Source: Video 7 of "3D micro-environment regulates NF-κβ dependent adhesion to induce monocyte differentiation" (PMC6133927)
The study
The authors ask how the physical surroundings of monocytes, and their attachment to a surface, relate to their differentiation into macrophages. They mainly use the human monocytic line THP-1, and use RAW 264.7 cells (a mouse macrophage-like line) for some adhesion imaging because these are easier to transfect.

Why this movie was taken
It is the control, without chemical inducer, for a companion movie of a cell treated with PMA (phorbol 12-myristate 13-acetate). The printed labels read "Control RAW cell" and "Pax GFP". The cell expresses paxillin-GFP, a marker of focal adhesions, shown in greyscale in a single panel. Imaging is by TIRF (100x objective, 488 nm laser, penetration depth 70 nm), so signal comes from very near the glass. The matching figure gives control cells as 1 h after seeding; that this movie has the same timing is likely but not stated. There are 60 frames; frame interval and scale are not given.

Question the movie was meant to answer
How do paxillin-GFP-marked focal adhesions behave over time in an untreated cell, and how long does each one last?

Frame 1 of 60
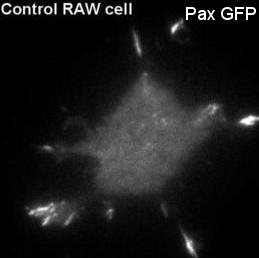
This is a mouse macrophage-like cell holding onto glass through integrins, transmembrane receptors that cluster and connect the substrate to actin. Paxillin is a scaffold recruited to the cytoplasmic side of those clusters, where it works with proteins such as FAK and vinculin. In other adherent cells, small adhesions either disassemble quickly or, under actomyosin pull, enlarge and elongate along the line of force. Paxillin-GFP therefore reports where adhesions exist, and how long each patch persists reports its lifetime. The movie asks how long they last without PMA, as a baseline for the treated cell.

The cell is already attached and star-shaped, anchored mainly at its periphery. Paxillin is concentrated in streaks at or beyond the tips of its arms, most pointing roughly back toward the body, as expected if the cell pulls inward on them. One lobe carries several near-parallel streaks, probably a broader spread region with several adhesions sharing load. Under the body, paxillin is mostly diffuse, probably a soluble cytosolic pool, with only a few faint puncta. Several streaks look detached from the body; the processes linking them may arch above the thin TIRF layer, though the outermost could belong to neighbouring cells. A single frame cannot show which adhesions are growing, stable or dissolving.

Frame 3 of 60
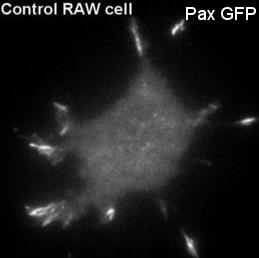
The cell is building new adhesions on one flank while weakening others opposite, so its grip is already being redistributed. On the left arm, paxillin expands from a small spot into a long streak within a faint fan, probably a thin lamella spreading over the glass; just above it, a barely visible spot gives way to two short streaks. This fits integrin clusters forming under fresh protrusion and recruiting paxillin as actomyosin pulls on them, although force is not measured here.

The body's close-contact zone then shifts toward these sites and meets the lower-left lobe and the neighbouring small adhesion, while the top streak lengthens outward and joins the body. These links support the idea that the processes had arched above the TIRF layer. On the right, the arm narrows and its tip loses paxillin, and the outermost streak shrinks and dims, suggesting partial disassembly or lifting. The lower-right streak persists, so turnover is local rather than cell-wide.

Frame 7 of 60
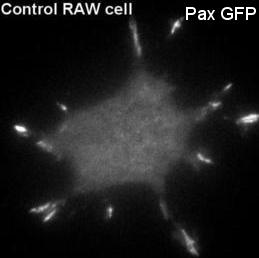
The cell is replacing adhesions stepwise along its arms rather than simply keeping or losing them. On the left arm, two paxillin spots appear just beyond the established streak, brighten and become one dense patch, while the older, inner streak fades within about three frames. Fresh integrin clusters are probably forming under a newly advanced tip and taking over load as the older site releases its scaffold.

The right flank now builds too, so the weakening noted there earlier was temporary: the outermost streak regains and enlarges its paxillin, a faint mark beside the body matures into a bright adhesion, and the upper arm gains a new distal spot. Meanwhile the lower-left cluster thins to a few streaks, and the neighbouring small adhesion shrinks as the body's close contact withdraws from it.

The top and lower-right anchors persist. The upper-right patch nearly vanishes and returns, so a brief loss of signal, perhaps membrane lifting beyond TIRF range, need not mean the end of an adhesion site.

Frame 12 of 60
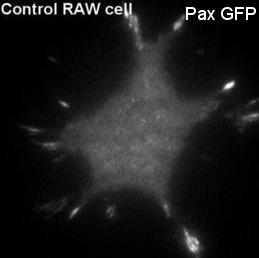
The cell is now shifting its grip in both directions, outward where arms advance and inward where they give way. On the upper-right arm, the distal paxillin spot grows into a bright patch as the inner one fades and the arm's contact zone broadens behind it, repeating the left arm's earlier handover. At the lower-left lobe the order reverses: a new streak assembles nearer the body, then the outer ones fade, probably as this edge retracts and re-anchors.

Maturation does not guarantee survival. The right-flank adhesion that had just brightened is nearly gone three frames later, and the left arm's dense patch holds through frame 11, then gives way to thin streaks by frame 12. Meanwhile the body extends upward, forking to the top streak and the upper-right patch, evidence that both belong to this cell. So many changes in one step could reflect sudden contraction or a longer recording gap, which would complicate lifetimes. The lower-right anchor persists and thickens.

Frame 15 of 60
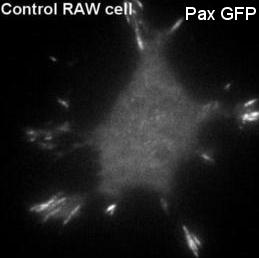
The cell is cycling its arms between release and renewed spreading. The left arm loses nearly all its paxillin within one frame, and the body's close contact draws back from that side. By frame 15 a faint sheet with several small spots occupies this region. The spots do not match the old streaks, so they are probably young integrin clusters under a new protrusion, not the old adhesions returning.

The lower-left lobe, which I took to be retracting, spreads again: its outer streaks almost vanish, then return as a bright, parallel set within a hazy sheet. Their similar place and direction leave open whether remnants were reloaded with paxillin or lifted membrane came back down.

On the right, the upper arm bends toward the outermost streaks, evidence that these belong to this cell. They brighten while the arm's former distal patch, bright through frame 14, collapses, consistent with load being handed over. The lower-right anchor thins into finer streaks but persists, so lifetimes differ widely within one cell.

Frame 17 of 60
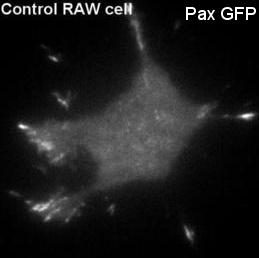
The cell is shifting its grip toward its left side. The young clusters on the left arm gain paxillin first and fuse into a denser band by frame 16. By frame 17 a bright streak caps the arm's tip and the body's close contact fills the gap behind it, which supports the idea that they formed under a new protrusion. In other cells, such early adhesions hold a protrusion in place while the rest of the cell follows, probably what happens here. The lower-left lobe also joins the body and adds a faint streak farther out.

The opposite sides loosen. The right-flank adhesion and nearly all of the upper-right streak vanish, while the lower-right anchor shrinks as the body's edge withdraws from it. On the right arm, one of the two outer streaks almost disappears. A thin strand links the other to the arm, and the inner patch partly regains paxillin, so last interval's outward handover was not final.

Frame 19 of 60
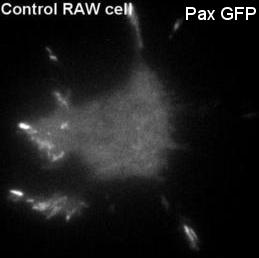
The cell gives up its right arm and commits further to the left. The outer streak goes first, breaking into a few dim beads by frame 18 while the arm's inner patch is still present, though shrinking. By frame 19 both are almost gone, and the body's close contact has drawn back to a nearly straight edge. This order suggests that adhesion release let the arm retract. Bleaching cannot explain it, because other sites brighten meanwhile.

On the left, the tip streak intensifies and the contact zone spreads up to the short streaks above the arm, evidence that these belong to this cell. The faint streak beyond the lower-left lobe matures into a bright adhesion as older streaks behind it dim, another outward handover.

The lower-right anchor gains paxillin and lengthens as parallel strands, and the upper-right patch returns, both far from the contact zone. They may be taking up tension lost from the right arm, although force is not measured. The small adhesion below the body fades.

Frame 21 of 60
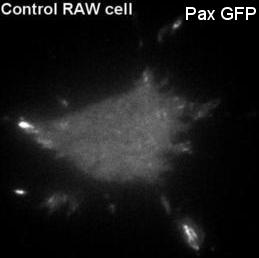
The cell lets go of one of its longest-held anchors and starts to rebuild the right side it had just abandoned. The top streak, present since the first frame, fades to a trace by frame 20, and the body's contact zone recoils to a short point that gains a small paxillin spot by frame 21, so even a long-held site can lose nearly all its paxillin abruptly.

On the right, thin projections extend first and paxillin patches appear along them a frame later. This order fits protrusion followed by integrin clustering; the right arm's release was therefore temporary, not a lasting commitment to the left.

The left tip streak stays bright while the streaks above the arm fade and close contact fills the notch beneath, perhaps concentrating grip at one site. Frame 20 joins two time points at a seam: its upper part is continuous with frames 19 and 21, but its lower part is not, so the lower sites are compared only between 19 and 21. Over that interval the lower-left lobe dims but keeps a shortened outer adhesion, and the lower-right anchor persists, now within a faint halo, probably locally spread membrane.

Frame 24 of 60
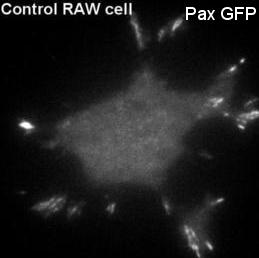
The cell re-extends its right side by anchoring ahead of its main contact zone. The tentative projections consolidate by frame 22 into a broad arm capped with a dense paxillin patch. An outer cluster then appears in frame 23 and brightens while the inner patch persists, so adhesions are being added, not simply handed outward. On a second prong, a lone paxillin spot appears first, and close contact reaches it only in frame 24. A thin process probably touched down at its tip before the membrane behind it settled. The lower projection on this flank fades, so not every trial contact is kept.

The top streak returns in place by frame 22 and lengthens, so its near-disappearance was a dip of about two frames; lifting of the membrane or reassembly on the same site could explain it. The lower-right anchor branches, with new streaks around a faint sheet. On the left, the contact zone withdraws while the tip adhesion stays bright, and the lower-left outer adhesion fades as streaks nearer the body rebuild.

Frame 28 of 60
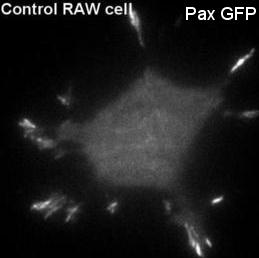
The cell turns its new right-side contacts into fewer, better aligned adhesions. On the upper prong, two paxillin spots brighten, extend toward each other and join by frame 27 into one slender streak pointing back to the body, as expected for adhesions maturing under actomyosin pull. Meanwhile the inner patch fades into the body's diffuse signal, so what I called simple addition now looks like a delayed outward handover. The neighbouring outer cluster is pruned to a single, dimmer streak, and the contact zone pulls back to a corner facing the surviving adhesions.

The upper-right patch nears extinction, though it has returned before. On the left, the tip adhesion dims by frame 26; then paxillin gathers behind it and at a separate site above the arm, and close contact re-extends only by frame 28. Again adhesion precedes close contact. The top and lower-right anchors persist, while the faint sheet beside the latter thins and leaves its side streak isolated but bright, so that streak survives without close-contact membrane around it.

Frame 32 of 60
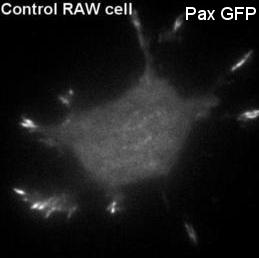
The cell releases its lower-right anchorage while strengthening grip elsewhere. The anchor's side branches go first, its main streak shortens, and by frame 32 it is dim and the body's close contact has withdrawn. The isolated side streak, still compact and bright in frame 31, vanishes one frame later, so surviving without close contact did not make it durable. Near-simultaneous loss suggests a shared cause, such as retraction or lifting of this arm, rather than independent aging.

On the lower-left lobe, a paxillin spot appears well beyond the older streaks by frame 30 and lengthens, while a faint sheet joins it to the lobe: again adhesion before close contact. The small adhesion below the body fades, then rebrightens as the contact zone reaches toward it.

The left arm concentrates paxillin at its tip as the patches behind fade. The upper-right patch returns, the outer right streak thickens, and the top streak dims while a thin strand reconnects it to the body, so weakening there is not detachment.

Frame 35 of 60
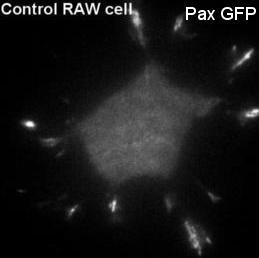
The cell moves its grip from the lower-left lobe back to the lower-right side, so the release I described there was only a dip. The dim lower-right anchor regains paxillin from frame 33, lengthens, and by frame 35 has a side streak plus two separate sites nearer the body. Close contact has not followed, so the cell is again adding adhesions ahead of it.

The lower-left lobe collapses as this rebuilding proceeds. Its parallel streaks and sheet are strong in frame 33, faint in 34 and nearly gone in 35; the outermost streak lasts slightly longer, while an inner one brightens, another probable inward re-anchoring.

On the left arm, the paired tip streaks reduce to one compact patch, and a streak emerges behind it as close contact withdraws. The top streak also brightens while its link to the body thins. The body's lower edge bows inward between flanking corners, a shape other cells adopt under contractile tension, so retraction may be loading the surviving anchors.

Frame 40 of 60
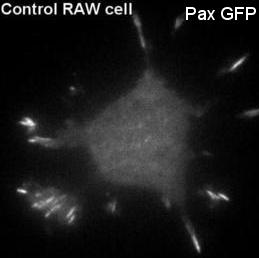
The cell re-spreads its lower-left lobe, so the collapse I described there was temporary. The inner streak I read as inward re-anchoring brightens first. Faint paxillin gathers just outside it in frames 36 and 37, resolves into parallel streaks by 38, and then sits within a widening sheet. The outermost site regains paxillin only by frame 40. This outward order suggests that a retained adhesion served as a foothold for new protrusion, with integrin clusters forming beneath it.

Close contact now follows adhesion on the lower right: the body extends a strand toward the anchor by frame 38, while the anchor's fan of streaks reduces to one slender, aligned streak, and the neighbouring side adhesion lengthens. The left arm likewise fills in behind its lengthening inner streak.

On the right, the body's corner withdraws, mostly after frame 38, and the outer streak dims, while the upper one thins but persists. Grip is again redistributed rather than simply gained.

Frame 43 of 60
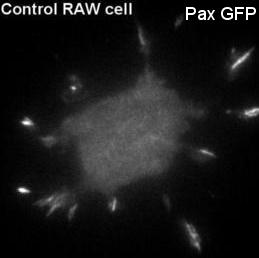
The cell shifts its close contact toward the left and lower-left while turning over anchors on the other side. On the lower right, the strand that had followed adhesion withdraws by frame 41, so that link was brief. The side adhesion vanishes in the same step, yet the main anchor persists and broadens into several strands. Unlike the paired loss around frame 32, one site goes alone, so local release as well as whole-arm retraction probably limits lifetime.

On the right flank, a faint trace flickers, then paxillin builds a distinct streak through frames 42 and 43, while the outer streak recovers and the upper one lengthens. These sites may be taking over load.

On the left, the arm's inner streak dissolves into a diffuse patch while its tip stays compact. The lower-left lobe's outermost site brightens as the streaks behind dim, mainly by frame 43, another likely outward handover. The small adhesion below the body sharpens as close contact reaches toward it.

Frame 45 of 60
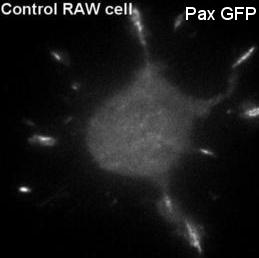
The cell abruptly withdraws from its left and lower-left sides and re-spreads along its top and right arms, reversing the shift I last described. Within one frame, the left arm's tip patch and the lower-left lobe's inner streaks lose nearly all their paxillin, and the body's close contact recoils to a smooth, rounded edge. Such joint loss fits contraction or lifting of this flank better than independent aging. The lobe's outermost adhesion nevertheless stays compact and bright, while the small adhesion below the body fades more slowly, nearly disappearing by frame 45.

The left arm's inner patch, which had been diffuse, gains paxillin and sharpens into a dense streak, probably an inward re-anchoring. A separate streak assembles beyond the dimming site above this arm.

On the lower right, the faint side site brightens as the body reaches it, and by frame 45 a sheet extends on to the main anchor. The upper-right arm also extends, joining its older streak through a curved strand, while the top streak lengthens outward.

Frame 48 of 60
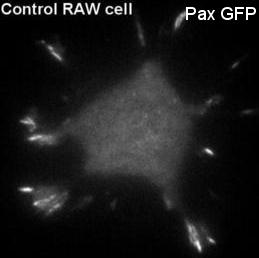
The cell swings its grip back to the left, so the withdrawal in my last note was a brief dip. The lower-left lobe rebuilds first: faint paxillin appears by frame 46, becomes a fan of parallel streaks by 47, and a sheet then fills out to the retained outermost adhesion. That adhesion probably kept a process tethered there, so membrane could settle and integrin clusters re-form or reload behind it. On the left arm, the inner streak lengthens outward, the body's close contact reaches back toward it, and the lost tip site returns as a forked patch by frame 48.

The opposite arms release in sequence. The upper-right arm's curved link goes by frame 46 and its streak then shrinks; the outer right and top streaks drop sharply by 48. The compact right-flank adhesion, upper-right patch and upper-left streak strengthen meanwhile, so bleaching cannot explain the losses. The lower-right anchor outlasts its connecting sheet and gains a side site.

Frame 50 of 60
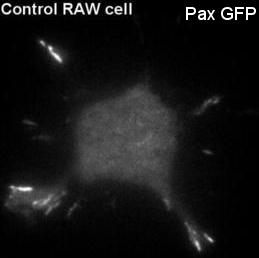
The cell narrows its grip mainly to the lower-left lobe, the lower-right arm and the upper-left streak. Its top side releases first: by frame 49 the top streak and upper-right patch lose nearly all their paxillin and the body's apex recoils. The patch was bright one frame earlier, so strong paxillin did not predict survival. The left arm follows: its tip condenses in frame 49, then both sites fade by frame 50 as close contact withdraws. My swing back to the left therefore holds only for the lower-left lobe. On the right, a patch near the arm's base brightens in frame 49 and is dimmer but still present in 50, after the arm's link to the body is lost.

At the lower-left lobe, the retained outermost adhesion lengthens outward, then a sheet spreads beyond the older streaks with faint spots at its edge, probably nascent integrin clusters under new protrusion. The right-flank adhesion also dims by frame 50, while the upper-left streak brightens, arguing against bleaching or focus loss as the sole cause. On the lower right, a strand reconnects the body to the anchor, yet the anchor itself thins, and its side site brightens only in frame 49 before dimming again. A simple shift of load onto this survivor is therefore not supported.

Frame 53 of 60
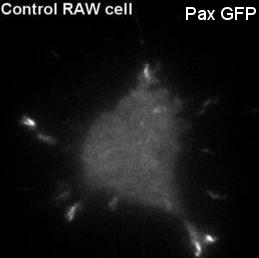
The cell abandons two of the three sites to which I said it was narrowing its grip, and re-anchors closer in and on other arms. The upper-left streak collapses to a trace by frame 51. The lower-left lobe loses its new sheet in the same step, so that protrusion failed to stabilize. Its outermost adhesion, a foothold through several cycles, stays bright in frame 51 and is almost gone a frame later. A streak nearer the body had already begun gaining paxillin, consistent with inward re-anchoring during retraction.

The left arm recovers meanwhile: both sites brighten by frame 51, then paxillin concentrates at the tip. The apex re-extends with a fresh paxillin patch by frame 53, and the body's lower edge advances toward the reappearing small adhesion. The lower-right anchor persists, its side site strengthening, and a faint streak appears above it. Bright adhesions can thus lose their paxillin within one or two frames, through disassembly or lifting, while neighbours rebuild.

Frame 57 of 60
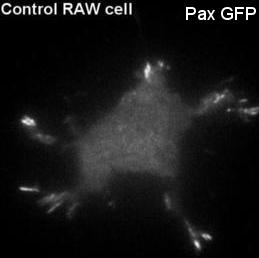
The cell re-extends its lower-left and upper-right arms while its lower edge retracts, so the lower-left abandonment I described was temporary. There, a fan of paxillin streaks forms outside the retained inner streak by frame 54 and brightens through 55 and 56. The inner streak dims as a separate outermost streak sharpens by 57, near a faint earlier trace that may have been a remnant. The inner anchor thus probably served as a foothold for protrusion before grip passed outward.

The upper-right arm repeats the stepwise advance: its patch strengthens first, then a distal cluster assembles, mostly in frame 57, as close contact reaches the arm. The apex adds small spots beside its established streak, while the right-flank sites below fade.

Between frames 55 and 57 the body's lower edge bows inward, and the small adhesion there shrinks. The lower-right anchor and its inner site remain beyond the withdrawn contact, probably still tethered through lifted membrane and perhaps bearing tension. The left tip also persists.

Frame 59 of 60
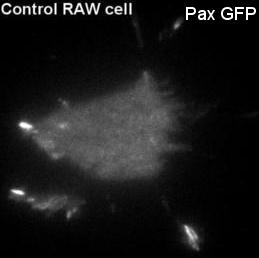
The cell continues to build its apex and right arm. In frame 58 the distal cluster on the right arm brightens as the patch behind it dims, another outward handover, and close contact now runs along the arm toward it. A faint forked trace appears above the cluster. A new streak assembles well beyond the apex while the established apex adhesion is still bright, so anchorage is being added farther out before the older site is given up.

Below, the cell trims its grip. The lower-right anchor loses its side site and is reduced to one slender streak, still separate from the body, and the lower-left fan dims while its outermost streak persists. The lower edge stays notched, as in a cell pulling between its remaining corners, though force is not measured. The left arm keeps its tip adhesion ahead of close contact.

Frame 59 cannot be read as the next step. It shows a left-committed cell with a spiky right edge that closely matches frames 19 to 21, and it repeats the upper part of frame 20 exactly. It is almost certainly an earlier image out of place, so the apparent collapse of the apex and right arm is not a release by the cell.

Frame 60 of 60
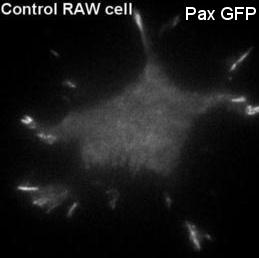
The cell carries on the outward advance of frame 58, with frame 60 one or two recording steps later once the misplaced frame 59 is set aside. The streak beyond the apex extends farther out and is tethered to the body by a thin neck, while the older apex adhesions have gone. The right arm repeats this: its inner patch fades and close contact reaches the two adhesions that were already bright at its tip, adhesion again before membrane. A slender streak now stands where a faint forked trace lay above them.

On the left, close contact re-extends to the arm's inner adhesion, and small sites reappear above the arm; the tip stays bright but forked. The lower-left outermost streak persists. The lower-right anchor broadens and regains a faint side site. The lower edge has lost its notch and is fringed with fine spikes, probably retraction fibres left as the edge withdrew, though filopodia are possible.

Across the movie, most sites gain and lose paxillin within about four to six frames, often in the same places, while the lower-right anchor site persists by remodelling. Without a frame interval, and with lifting mimicking disassembly, true lifetimes stay uncertain.

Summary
This macrophage-like cell grips glass through peripheral integrin clusters that recruit paxillin, probably under actomyosin pull, while its body stays in roughly the same place. It extends arms, anchors their tips, then releases, re-anchors or reloads them.

From frames 1 to 7, the left arm builds new paxillin sites beyond an older streak, which fades. By frame 17, grip favours the left and lower-left; the right arm releases by 19 and is rebuilt by 24. The lower-right anchor dims at frame 32 and recovers by 35, as the lower-left lobe collapses; that lobe re-spreads by 40. Whole flanks switch within a frame or two around 44–45, 48–50 and 51–53. From frame 54 to the end, the apex and right arm advance outward in steps, while the lower edge withdraws.

The cell thus keeps a star-shaped anchorage by remodelling many of the same sites, without visible net migration. I often read brief dips as final losses, and later frames corrected me. Two frames should not be read as a time sequence: frame 59 is an image from around frame 20 out of place, and frame 20 combines that image with the lower part of frame 60.

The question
Partly answered. Adhesions in this untreated cell are dynamic: many paxillin patches appear, brighten, and fade or vanish within a few frames. At 18 peripheral sites, completed spells of visible paxillin last a median of about four to six frames, depending on the brightness cut-off. The range is wide, from single frames to about 28 frames at the left tip (16–43). Other examples are the right arm (17–24) and the upper-left streak, bright at 50 and a trace by 51. The lower-right site is present throughout, but by remodelling, so its persistence is not one unchanged adhesion's lifetime.

Durations in minutes cannot be given without a frame interval. Membrane lifting can mimic disassembly, and the shortest spells may be such flickers. In the companion movie the PMA-treated cell is rounder, with many small paxillin patches along its rim and beneath its body, and keeps its outline. One cell of each kind, with no known intervals, cannot show whether PMA changes lifetime.

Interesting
First, lost paxillin often returns at nearly the same place and angle: the top streak is within a few degrees of its earlier direction each time it is bright, and so is the upper-right streak. Integrin remnants, tethered processes or local matrix could mark these sites. In other cells, a stable αVβ5 integrin scaffold can lose paxillin and later regain it, and such sites can serve renewed spreading (PMC10920918). The recurrence is clear; its cause here is uncertain. Imaging integrin and a membrane marker with paxillin, plus uniform or patterned ligand, would test this.

Second, tip adhesions often precede or outlast nearby close contact (frames 24, 28, 48, 58–60). Arms may touch down at their tips, with raised membrane between; in fibroblasts, filopodial adhesions form first and are then overrun by the lamellipodium (PMC4167701). I am fairly confident of the pattern, less of the geometry. Interference reflection or multi-angle TIRF with a membrane dye would show it.

Third, neighbouring sites often vanish together while others brighten (frames 19, 45, 50). Contraction could release a flank and shift load to survivors, but not every survivor strengthens: the lower-right anchor dims at 49–50. Lifting or a recording gap could contribute. My confidence is low. Timestamped traction-force imaging, with and without myosin inhibition, would test it.

